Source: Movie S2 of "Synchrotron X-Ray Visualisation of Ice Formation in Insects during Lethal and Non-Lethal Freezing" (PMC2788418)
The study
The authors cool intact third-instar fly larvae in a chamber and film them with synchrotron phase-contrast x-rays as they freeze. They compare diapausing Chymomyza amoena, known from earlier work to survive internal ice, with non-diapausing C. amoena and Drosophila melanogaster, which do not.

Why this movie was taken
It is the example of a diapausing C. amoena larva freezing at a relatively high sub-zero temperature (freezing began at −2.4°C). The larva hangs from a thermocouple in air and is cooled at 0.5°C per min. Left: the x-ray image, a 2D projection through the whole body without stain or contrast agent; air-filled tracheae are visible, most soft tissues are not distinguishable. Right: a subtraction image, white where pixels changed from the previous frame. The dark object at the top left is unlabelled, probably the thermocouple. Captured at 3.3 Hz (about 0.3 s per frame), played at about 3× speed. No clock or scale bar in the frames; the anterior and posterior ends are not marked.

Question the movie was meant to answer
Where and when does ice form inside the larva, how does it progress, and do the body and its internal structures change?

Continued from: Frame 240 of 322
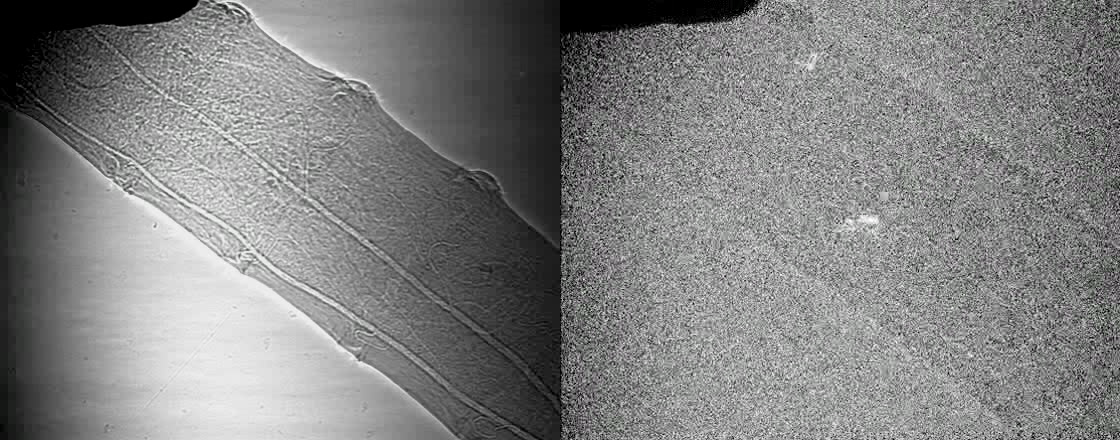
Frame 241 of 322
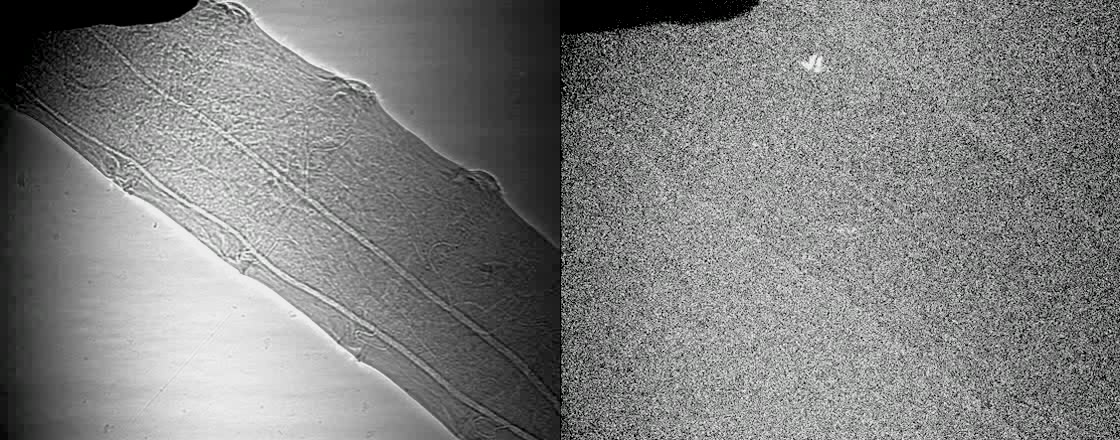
Two sites inside the larva's ice are changing independently. Within about 0.3 s, the one toward the second tracheal trunk mid-body nearly stops changing, leaving only a faint remnant on the side toward the nearer trunk. The one between the second trunk and the opposite flank, close to the thermocouple, becomes brighter and more compact in almost the same place. There the redrawn x-ray image is slightly dimmer, as at earlier flashes, so crystals within the region that coarsened first are probably still shifting; slow growth in a confined space could drive this.

The redrawn view also shows how evenly the body has now swelled: about 2% wider than at the start both near the thermocouple and mid-body, and about 1.4% farther along. The first region has gained only about 0.1% since the previous redrawn view about 7 s ago, whereas the middle has gained about 0.35%. Ice near the thermocouple is therefore probably close to its final amount while the rest catches up.

The far part of the visible body is quiet; the grainier subtraction background also covers the surrounding air, so it is not tissue change. Both air columns stay continuous.

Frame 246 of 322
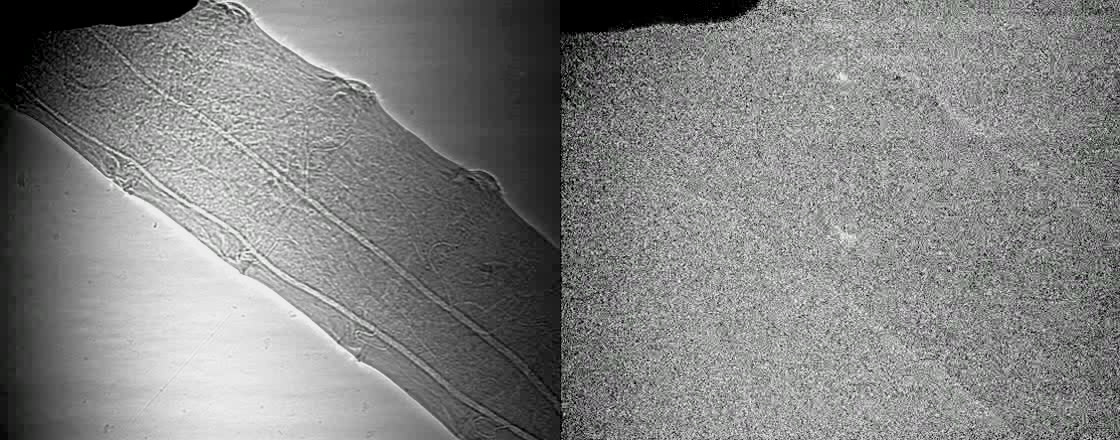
The site near the thermocouple, between the second tracheal trunk and the opposite flank, creeps, stops, then resumes. It keeps changing for about 0.6 s while moving away from the thermocouple, dwindles to a speck and goes quiet. About 0.6 s later, a weaker spot appears slightly farther in the same direction. Ice inching along a liquid remnant could move like this, as could a bend or strain passing through crystals already there; squeezed fluid is also possible.

The mid-body site between the trunks also flares again, close to its earlier remnant. Two distant sites restarting in the same frame could be chance, or a small mechanical disturbance that tilts crystals in both places.

Stretches of cuticle on the flanks register faintly at that moment. Both flanks had already been moving slowly apart for over a minute, so this may be another small step of the same swelling, although a slight shift of the whole body would look similar. The x-ray view is not redrawn in this span and cannot separate the two.

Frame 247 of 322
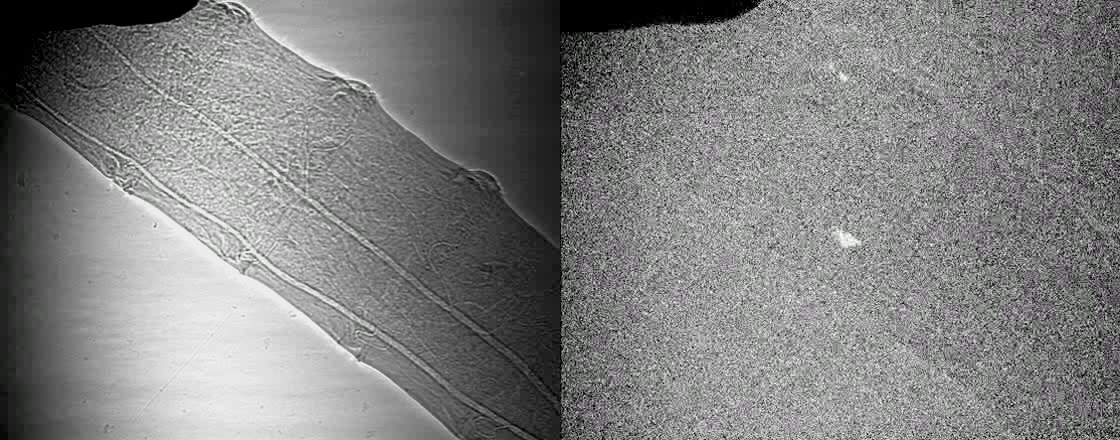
The mid-body site between the trunks intensifies: within about 0.3 s its diffuse signal becomes a bright, compact patch with hardly any change of position. The x-ray image darkens in the same patch. Such dimming suits a crystal that has turned more squarely into a diffracting angle, and earlier patches that dimmed the image soon cleared, so this need not mean that more water froze in that instant. The weaker site near the thermocouple, between the second trunk and the opposite flank, also keeps changing in almost the same place, so its restart was more than a one-frame flicker.

The cuticle traces on both flanks meanwhile fade, leaving only faint stretches. The slight body movement is therefore subsiding just as the mid-body signal strengthens, so it is unlikely to be producing the patch directly. It may still have helped trigger both restarts, for example by tilting crystals or by bringing ice into contact with leftover liquid, but coincidence remains possible. No trunk shifts along its length.

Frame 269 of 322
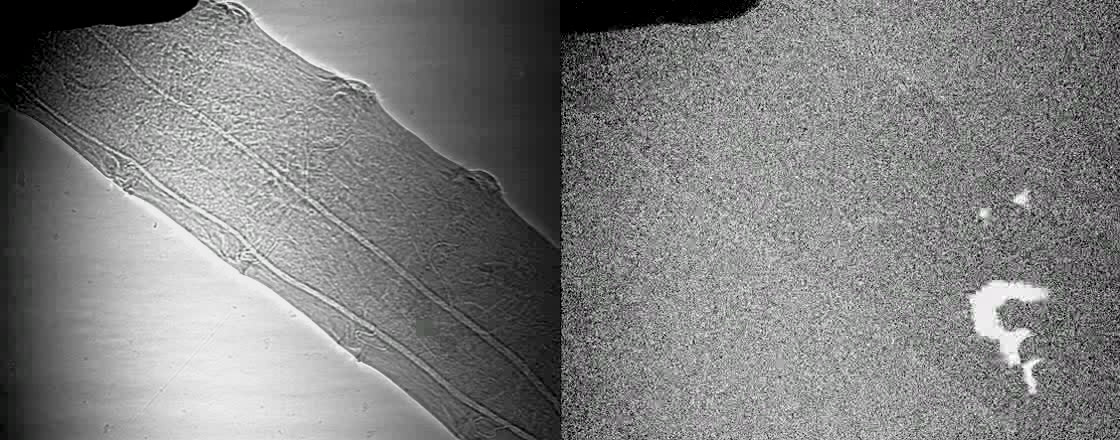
The larva's activity has shifted mainly to the part of the body farthest from the thermocouple, where an unusually large patch now changes at once. Over about 7 s the mid-body site clears, and bright patches come and go between the second trunk and the opposite flank. A separate site between the trunks creeps towards the nearer one over about 3 s. Then a tail appears between the trunks, and one frame later a broad crescent crosses the second trunk in projection, about 0.4 body widths long.

The crescent is many times larger than most flashes and appears within about 0.3 s, several times faster than the first sweep travelled. It darkens the x-ray image by about 5%. That suits one large ice crystal, curved round a fat body lobe or gut loop, suddenly turning into a diffracting angle; rapid freezing of a sizeable volume of supercooled haemolymph would also be sudden and remains possible.

A view redrawn just before the burst shows the body no wider near the thermocouple than about 7 s earlier, but still widening elsewhere, so this far region was probably still gaining ice. Neither trunk shifts along its length, and both stay air-filled.

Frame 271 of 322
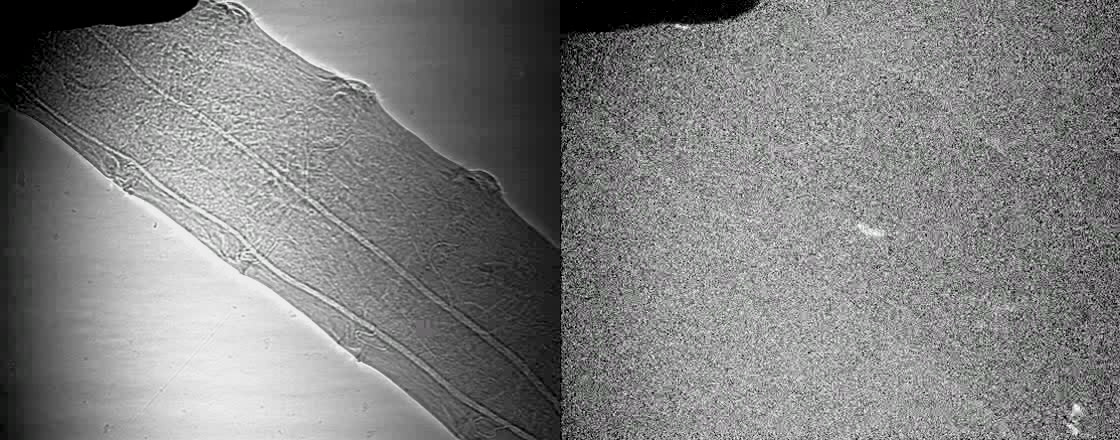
The large event far from the thermocouple ends abruptly and reverses. The crescent across the second tracheal trunk shows almost the same outline for a second frame, losing only its trailing tail, then is gone. In that second frame the x-ray image there has already returned to its previous brightness, so the subtraction image recorded the patch once as it dimmed and once as it cleared. The change therefore lasted only about 0.3 s.

A sizeable pocket of fluid that had just frozen should not revert like this. A crystal swinging through a diffracting angle would, and ice crystals do diffract synchrotron x-rays strongly enough to be imaged that way (PMC4453972). Soft tissue displaced and then returning could also register twice, but the compact, even dimming fits it less well. On this reading the crescent outlines ice that was already present, perhaps moulded round an organ.

Meanwhile, two spots beside the second trunk mid-body give way to a short streak running roughly along it, and a small patch develops near the nearer trunk at the far end of the visible body. Both air columns stay intact.

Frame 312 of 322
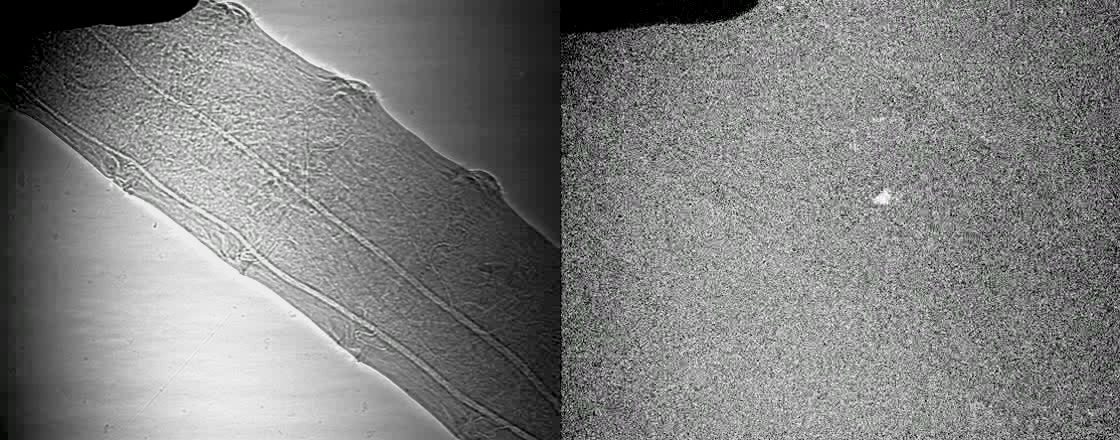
The larva's ice is still shifting in scattered places, roughly 80 s after the first spreading change. Over about 12 s, activity leaves the mid-body streak and recurs between the trunks, mostly towards the nearer one. It then appears far from the thermocouple, just beyond the second tracheal trunk, and finally as a bright row midway between that trunk and the opposite flank. By the current frame the row has faded to traces, leaving a compact spot beside the second trunk, near one active about 2 s earlier.

These changes follow no single direction, so ice has probably already threaded much of the body and its crystals adjust as the last fluid freezes; squeezed fluid could contribute. The body is now about 2.1% wider than at the start near the thermocouple and 2.4% wider mid-body, with the far part still catching up at about 1.8%, so freezing has slowed but probably not stopped. Further coarsening is slight.

In freeze-tolerant insects generally, slow extracellular freezing draws water out of cells and concentrates their solutes, so that they avoid freezing inside (PMC9860888); this movie cannot show which happens here. Both air columns stay continuous.

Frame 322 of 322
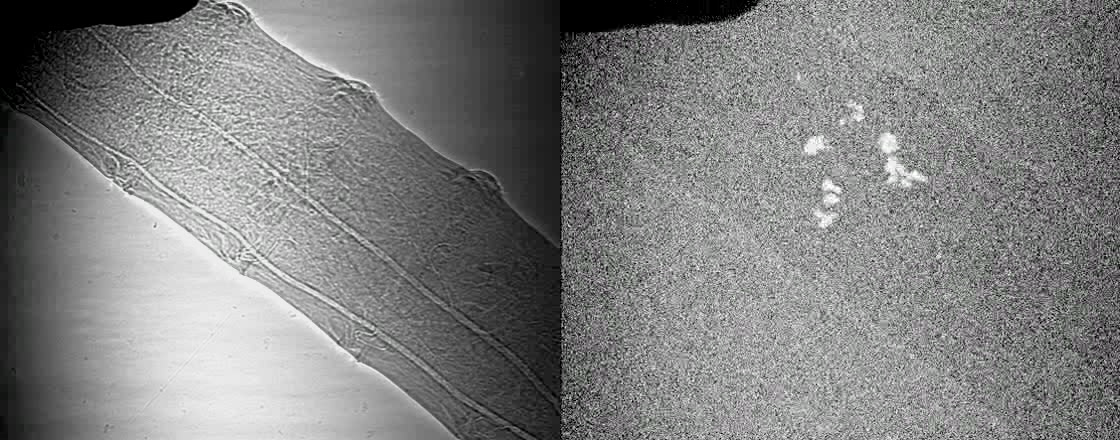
The larva's ice flares again mid-body as the movie ends. Over about 3 s, the spot beside the second tracheal trunk fades and small patches flicker midway towards the opposite flank, between the trunks and at the far end of the visible body. Several faint spots then appear mid-body, and within about 1 s changes at or near some of them swell into bright patches. The strongest lies midway between the second trunk and the opposite flank and leaves the x-ray image darker there in the last frame. By then, patches form a broken ring spanning the second trunk in projection.

Crystals moulded round a gut loop or fat body lobe may have turned almost together, perhaps because ice growing between them strained the whole group; linked pockets freezing in quick succession could also do it. The movie stops before showing whether the patches clear.

Flashes show where something changed, not how much ice formed. Slower signs report that better: coarse texture and the nearer trunk's waviness persist, and the body is now about 2% wider than at the start along the visible length. Both air columns and the cuticle remain continuous, so there is no gross rupture, but cell fate and survival are not visible.

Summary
The larva's flexible cuticle encloses haemolymph, gut and fat body, threaded by air-filled tracheae. Until about 7 s it looks unfrozen. At about 8–15 s (frames 27–51) one patch leaves the thermocouple end, runs out beyond the second trunk, turns, and returns between the trunks, like something growing along a looped tube. At about 15–18 s a broad front spreads toward the thermocouple, and the nearer trunk, which lies close to one flank, is pushed. This was probably ice entering supercooled fluid.

By about 30 s the interior toward the thermocouple is lastingly coarse and the nearer trunk wavy. Coarsening then builds through the rest of the visible body, and the body slowly widens by about 2%. Brief flashes recur throughout until the end at about 97 s. Where the x-ray image was redrawn at the right moment, the clearer ones dimmed it for about one frame and then cleared, so they probably mark ice crystals moving rather than new pockets freezing. Tracheal air columns and cuticle stay continuous.

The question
The movie answers partly. Ice probably enters from the thermocouple end at about 7–8 s, sweeps along a hairpin path (frames 27–51), then spreads broadly (frames 49–60). Nucleation may lie outside the field. Lasting texture (frames 97, 145, 193, 241, 313) and swelling are the best evidence for how it progresses. The flanks do not separate before the sweep. Widening then reaches about 1.5% near the thermocouple by frame 145 and nearly levels off, while the middle and far parts lag at about 0.5% and reach 2.4% and 2.0% by frame 313. So the bulk of freezing probably proceeds away from the thermocouple, and it looks slowed but unfinished at the end.

The nearer trunk bows by up to about 3% of the body width and does not recover. Depth is lost in projection, so the movie cannot show which compartment froze, whether cells froze, or survival. The x-ray view is fully redrawn only about every 7 s, so it cannot date texture more finely.

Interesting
1. The first sweep follows a hairpin at about 0.4 body widths per second and changes the tissue texture along its track. Ice may travel through the gut before the haemolymph; nucleators in the gut typically start ice in freeze-tolerant insects (PMC9860888). Sure of the path, unsure of the organ; marking the gut contents for x-rays would test it.

2. Later flashes dim the image and clear (frames 97, 169, 269–270). Diffraction by crystals that tilt briefly is the best explanation I have. Sure of the dimming, moderately sure of the cause; recording the diffracted beam would decide. In companion movies of a diapausing larva frozen at −3.3 °C and a non-diapausing one at −3.7 °C, similar flashes fade out only after roughly 160–190 s, so they are not special to larvae that survive.

3. The body swells and the nearer trunk bends, yet neither trunk measurably narrows. Fine tracheae fade and the second trunk loses contrast mid-body, more probably because ice texture masks them than because they collapse. Moderately sure; tomography before, during and after thawing, with respiration measurements, could tell.

